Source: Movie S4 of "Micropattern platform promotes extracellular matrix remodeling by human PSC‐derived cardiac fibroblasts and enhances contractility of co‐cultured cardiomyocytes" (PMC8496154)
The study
The authors differentiate cardiomyocytes (iPSC-CMs) and cardiac fibroblasts (iPSC-CFs) from the human iPSC line DF19-9-11T. They culture them, alone or together, on soft (10 kPa) PDMS printed with extracellular matrix, and examine cell migration, matrix and cardiomyocyte function.

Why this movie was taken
It belongs to the co-culture part, following earlier films of fibroblasts alone. Matrigel is printed as a 15° chevron of 30 µm lanes and bridges; cells do not readily attach to the unprinted PDMS. Both cell types are present, at 100 cardiomyocytes to 10 fibroblasts. Fibroblasts were added either with the cardiomyocytes (Day 0) or 4 days later; which condition this is is not stated. Single panel, greyscale transmitted light, with no fluorescent marker evident in the two frames seen, so cell types are not colour-coded. The text gives 13 h of time-lapse; 131 frames would mean about 6 min per frame (inferred). No printed clock. Scale bar 100 µm.

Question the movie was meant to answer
Do cells move in the co-culture, and if so where and in what directions relative to the printed pattern?

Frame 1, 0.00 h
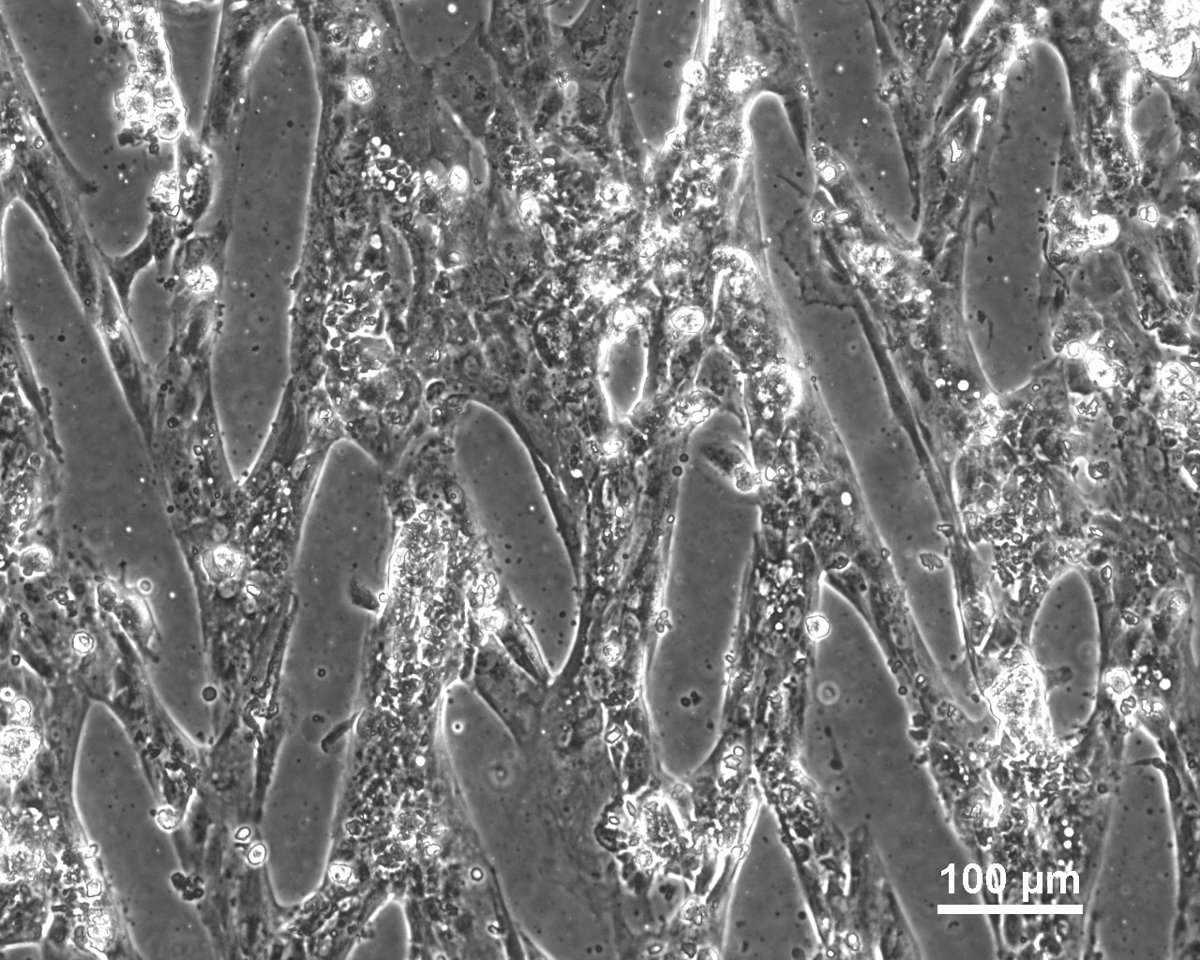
Human iPSC-derived cardiomyocytes and cardiac fibroblasts share a printed Matrigel lattice, which gives them integrin ligands on the lanes and bridges, while the bare PDMS between offers little to grip. Cardiomyocytes are contractile and normally couple to one another through adherens and gap junctions, crawling little. Fibroblasts are typically migratory: they polarise, pull on matrix, remodel it and can tug their neighbours along. The film asks whether cells still move when myocytes outnumber fibroblasts ten to one, and whether the chevron steers them.

The culture is already well established. Cells fill the lanes and bridges in a dense, nearly continuous network, leaving lens-shaped cell-free islands whose long axes follow the two chevron arms, so adhesion is still largely confined to the print. Granular, phase-bright mounds on the lanes are probably cardiomyocyte clusters mixed with rounded or dying cells. Long, thin cells lie flush against several island edges, a fibroblast-like shape, though without a marker identity stays a guess. Confinement is not perfect: a thin sheet with a ragged margin spans part of one narrow island, and a few cells or processes protrude into others. These could be lamellae or deposited matrix extending over the PDMS. One frame cannot show migration or beating.

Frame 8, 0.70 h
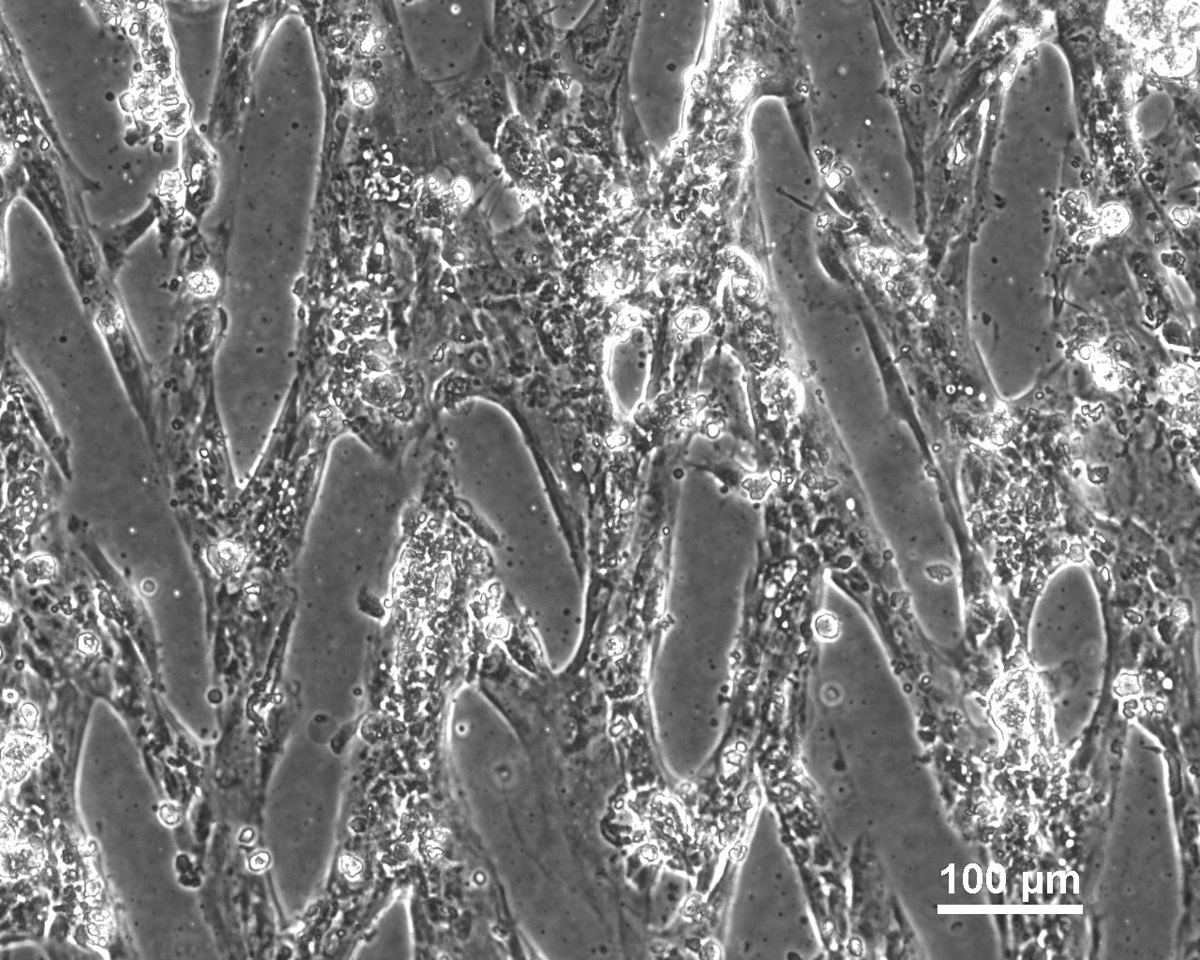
The cardiomyocytes are beating, and cells are already moving at the borders of the cell-free islands. At 0.70 h the packed lanes are caught shortened: cells across the field shift by up to about 7 µm, mostly along the lanes, and return by the next frame, while the bare PDMS hardly moves. Such a shared, reversible twitch fits an electrically coupled myocyte network; six-minute sampling cannot give its rate.

Around the long, narrow island, cells closed about 50 µm of the lower tip between 0.20 and 0.40 h, leaving a rounded end. That is fast for crawling, so a cell or sheet under tension probably swung or recoiled across the narrow tip, with actomyosin pulling against its anchorage on the Matrigel.

Higher in the same island, an edge cell gathered into a compact bulge by 0.40 h. The thin ragged sheet beside it became fainter, but its margin still spans the PDMS. At the upper left, a cell drew into a concave-sided bridge between lanes, as expected under tension, and a small gap opened in the dense lane to its right. Most bright mounds kept their places between beats. Unlabelled movers can't be assigned.

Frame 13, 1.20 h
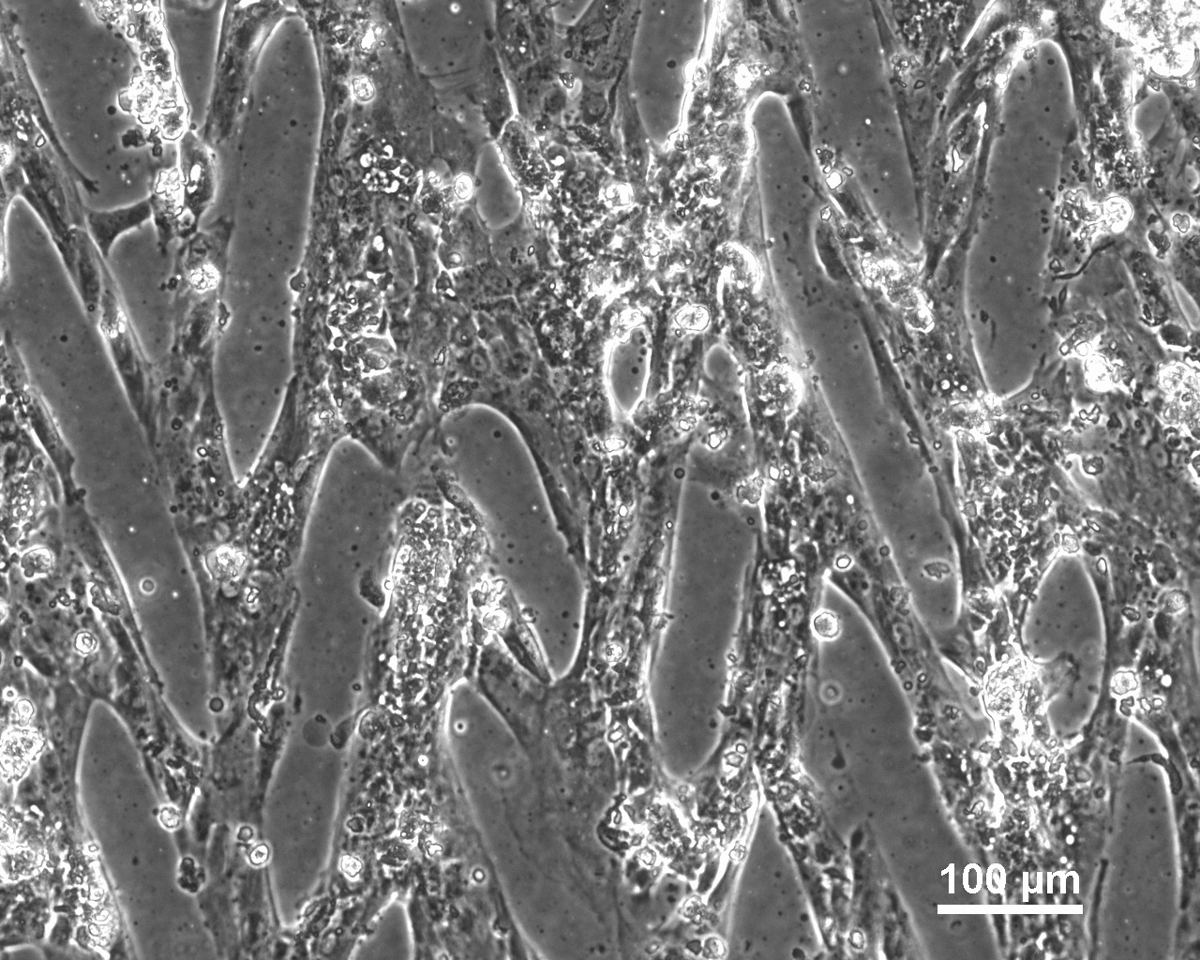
Tension keeps reshaping the tissue edges, opening some gaps while cells close others. In the dense lane right of the upper-left islands, cells drew back further from a partly covered patch, leaving a smooth-edged gap. Its rounded, sharp margins fit edges pulled taut by actomyosin between anchored ends. The upper-left bridging cell tightened into a compact strap, supporting the tension reading. At 1.00 h the lanes were caught in a weaker, reversible contraction, so these slow changes proceed in tissue that is also beating.

Closure continues elsewhere. The long island's lower end shortened by roughly another 15 µm, and cellular material protruded into the small oval island from the neighbouring bright mound. High on the long island's right flank, the ragged sheet was drawing in by 1.20 h, and a thin process that had reached straight out over the PDMS folded back toward the lane. Withdrawal of both fits poor grip on PDMS rather than stable deposited matrix. Most mounds stayed anchored, and the chevron persists.

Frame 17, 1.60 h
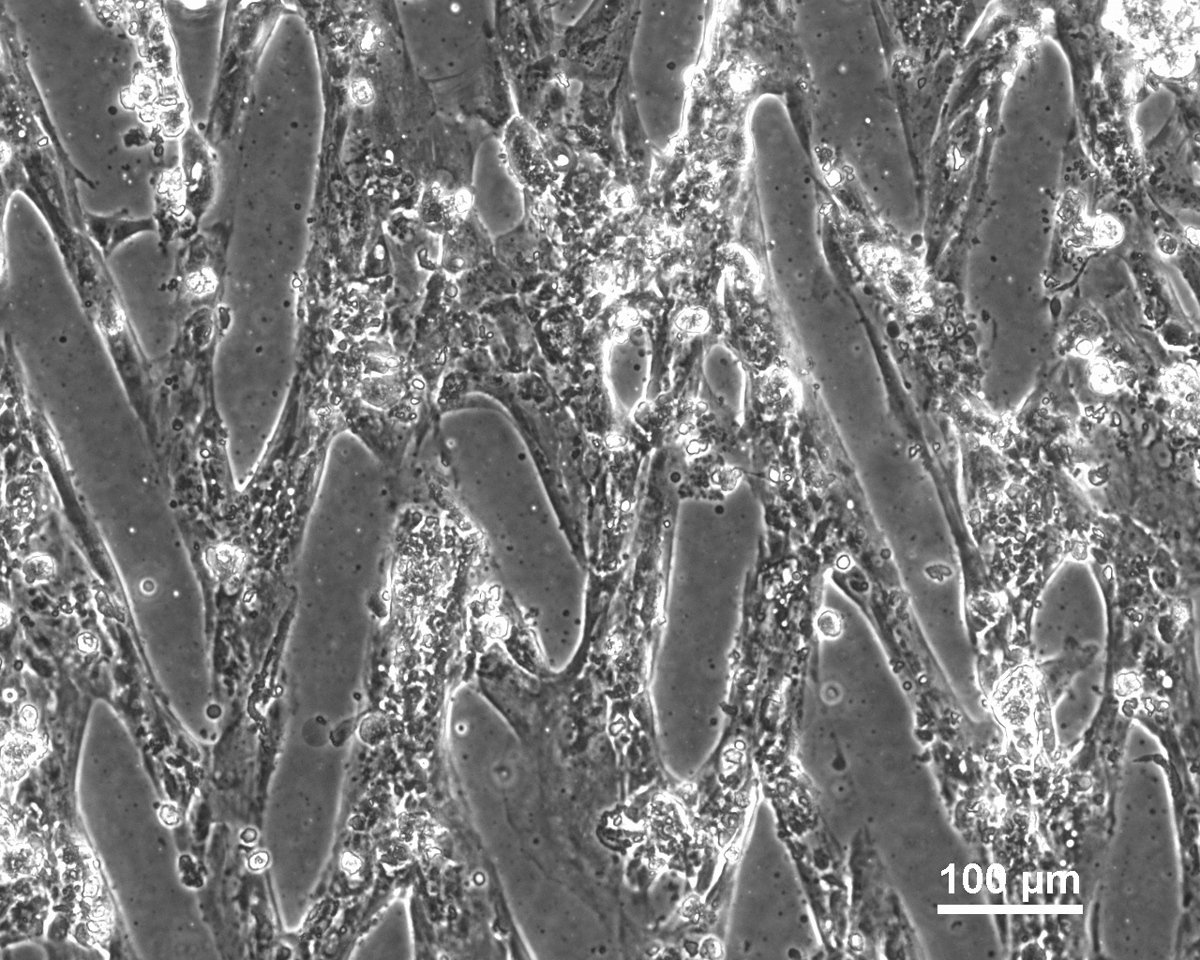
Cells are now dividing cell-free islands by bridging them, while one earlier closure has undone itself, so the borders behave as a reversible tug-of-war. In the island just right of centre, cells replaced the thin sheet near its top with a thick granular bridge by 1.50 h. The upper tip is now a separate small oval above a blunt margin, probably because cell bodies advanced between anchored lanes where only a lamella had reached. In the small oval island at lower right, material from the bright mound now spans almost the whole width.

The long island's lower end reopened by roughly 65 µm, mainly between 1.30 and 1.40 h, so the closure I described was temporary. The step persisted, so it is not a beat, and its speed fits a tensed cell or sheet losing its hold and recoiling better than crawling. Higher up, the ragged sheet shrank to a small fan by 1.40 h.

The upper-left strap thinned further, consistent with continued tension. A thin lamella-like rim also spread over the central curved island's top. The lanes are caught mid-contraction again at 1.60 h, yet most mounds and the chevron kept their places.

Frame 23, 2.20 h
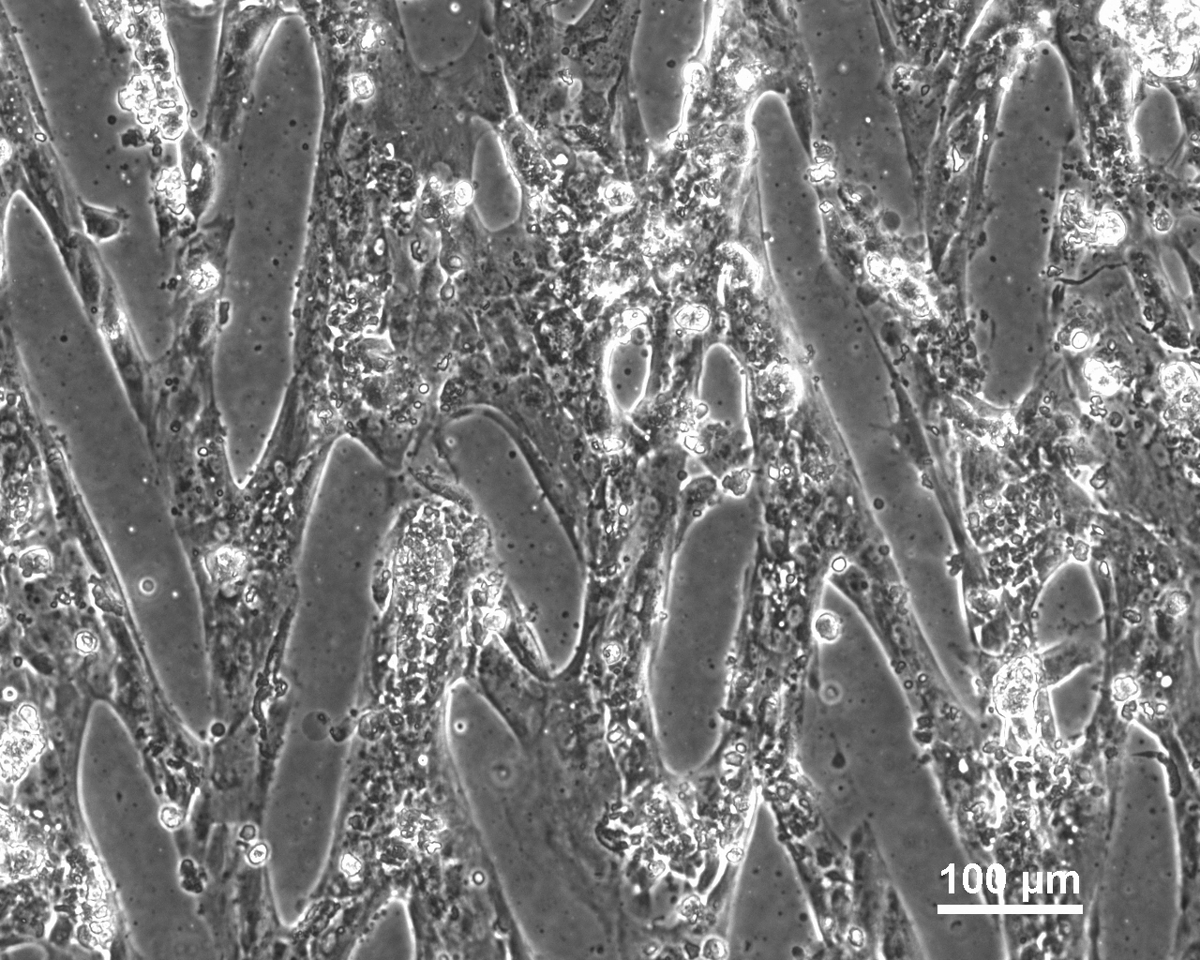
Tension is now stripping the bridges back, and where anchorage fails, gaps rejoin. The upper-left strap let go of its right-hand lane between 1.90 and 2.00 h and had drawn into a compact body against the left lane by 2.20 h, merging the two islands it had separated. This fits a contractile cell losing its weaker adhesion and shortening, as the earlier thinning hinted. The thick bridge right of centre also shrank to a narrow strap, so the oval above lengthened: compaction under tension rather than continued advance.

By contrast, material from the lower-right mound consolidated into a granular band across its oval, dividing it in two from about 1.90 h. The band's bright, straightening margins suggest that it is already under load between the two flanks.

Elsewhere cells gained ground. At the top, left of centre, they filled in roughly 30 µm of an island end that only a thin sheet had covered. The slender cell along the long island's right flank broadened, with fine projections over the PDMS, probably a fibroblast-like cell probing for adhesion. Most mounds and the chevron remain in place.

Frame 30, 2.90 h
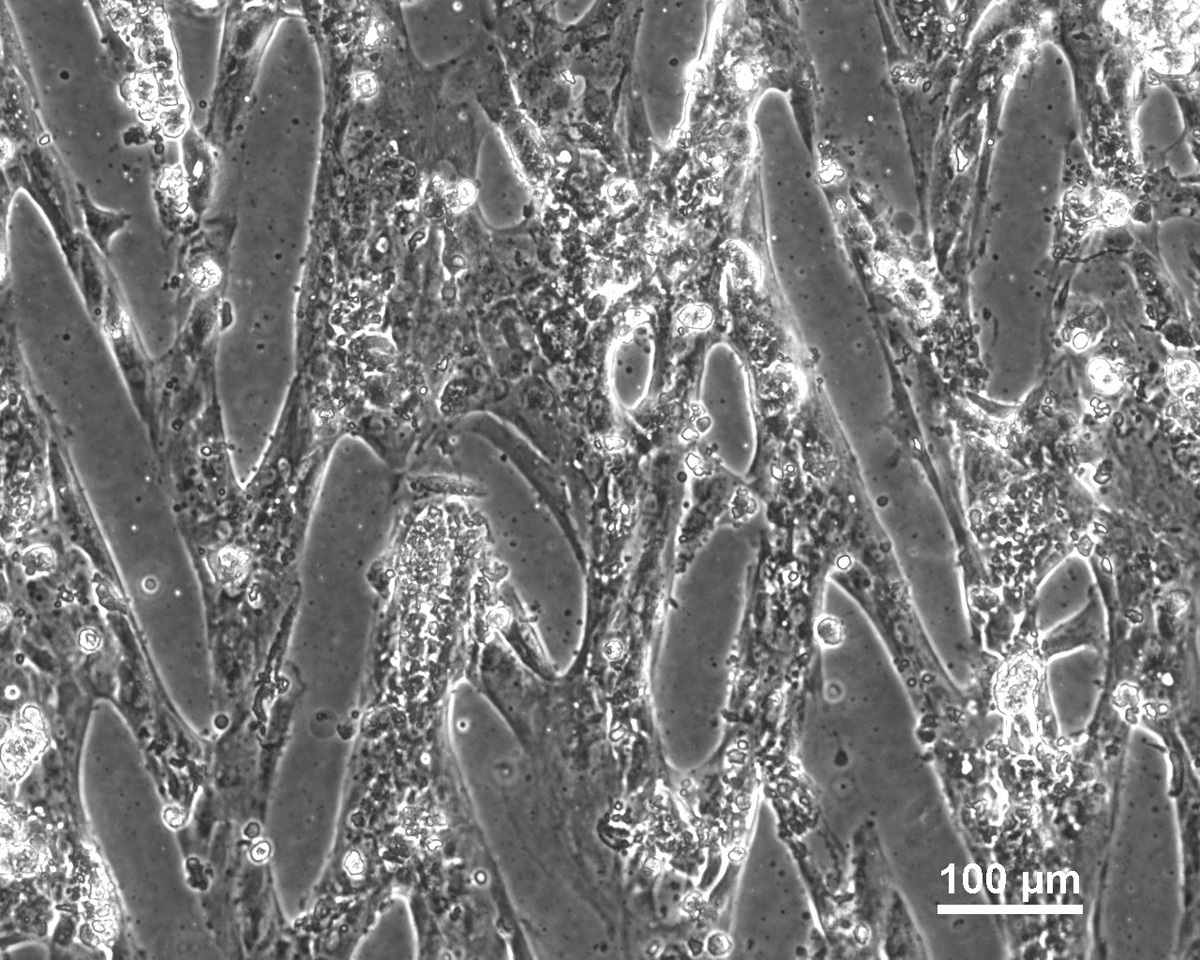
Cells are turning thin links into broader bridges while tension still opens gaps elsewhere. Right of centre, cellular material cleared from the oval's lower half by about 2.60 h, leaving a smooth margin, while cells advanced over the upper shoulder of the island below. The narrow strap has become a broader bridge, so the compaction I described was only one phase of an ongoing shift. In the lower-right oval, the dividing band narrowed and its margins straightened by about 2.70 h, then it spread up the right flank by 2.90 h, as if tension and spreading alternated.

Above the granular central cluster, an oblique strand straightened into a compact, striated-looking strap across the lane, consistent with cells aligning under load; these are not resolvable sarcomeres. A cell or sheet also spread along the curved island's right flank. The long island's slender cell withdrew its projections and narrowed against the lane, suggesting poor grip on PDMS. Near the right edge, a slit widened into a gap. The lanes twitched and recovered at 2.30 and 2.50 h. Mounds and chevron persist.

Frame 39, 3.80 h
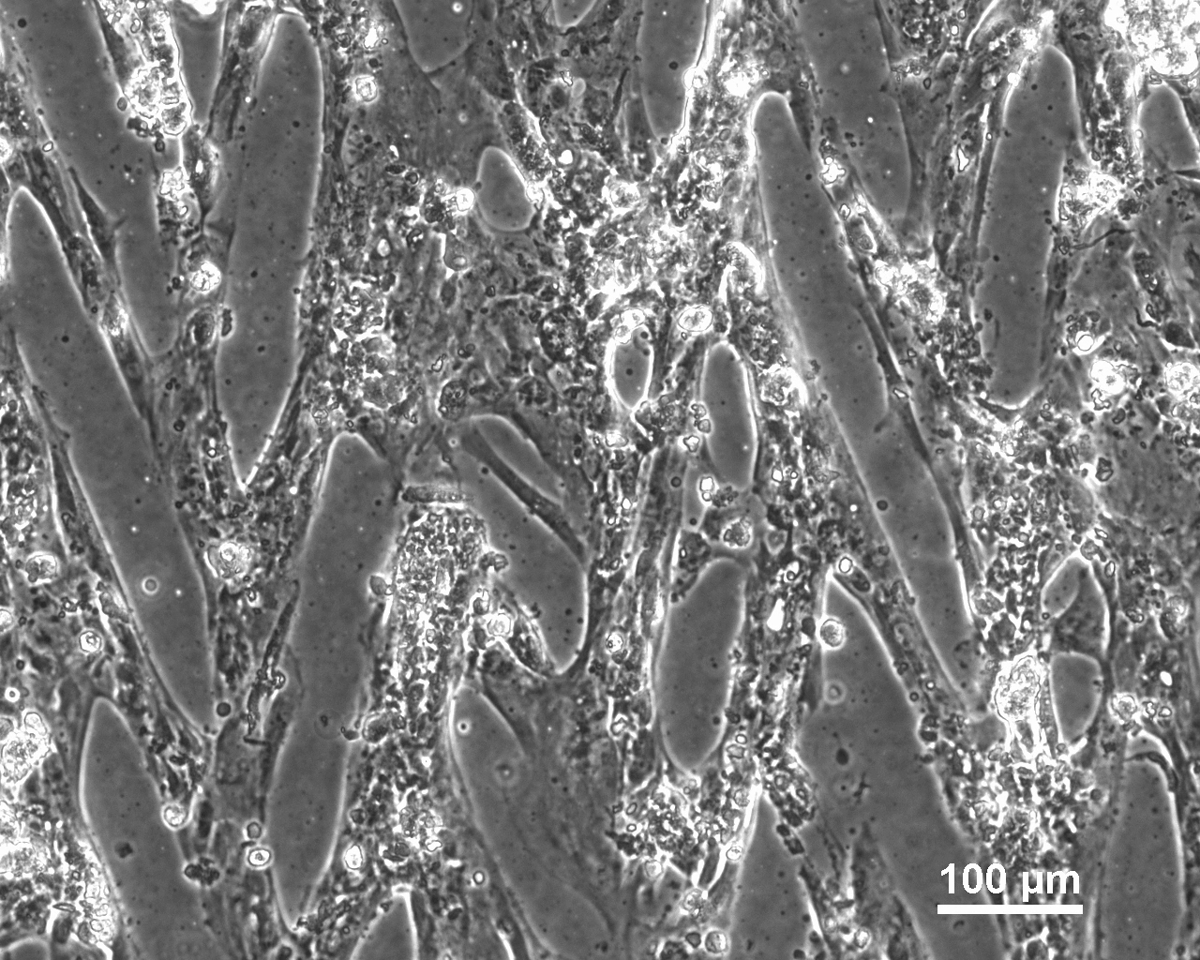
Cells are now lifting off curved margins and taking straighter paths, while others advance along the lanes. On the central curved island, the cell or sheet that had spread along the right flank tightened into an oblique strand, and from about 3.40 h a lens-shaped gap widened behind it. This fits actomyosin shortening a contact that is anchored at its ends but weakly held between them.

On the long island's right flank, the slender cell's body, with a bright particle riding on it, shifted roughly 30–40 µm up the lane, the clearest lane-parallel movement so far. A thin lamella fanned over the PDMS by 3.40 h and had partly withdrawn by 3.80 h, again suggesting poor grip. The behaviour is fibroblast-like, but identity remains a guess.

Right of centre, the bridge broadened further, blunting the island below. In the lower-right oval, cells widened the dividing band until only a small pocket remained above it. The upper-left remnant flattened into its lane. The 3.80 h frame again catches the whole network contracted, so small shifts seen only there belong to the beat. Most mounds stayed anchored.

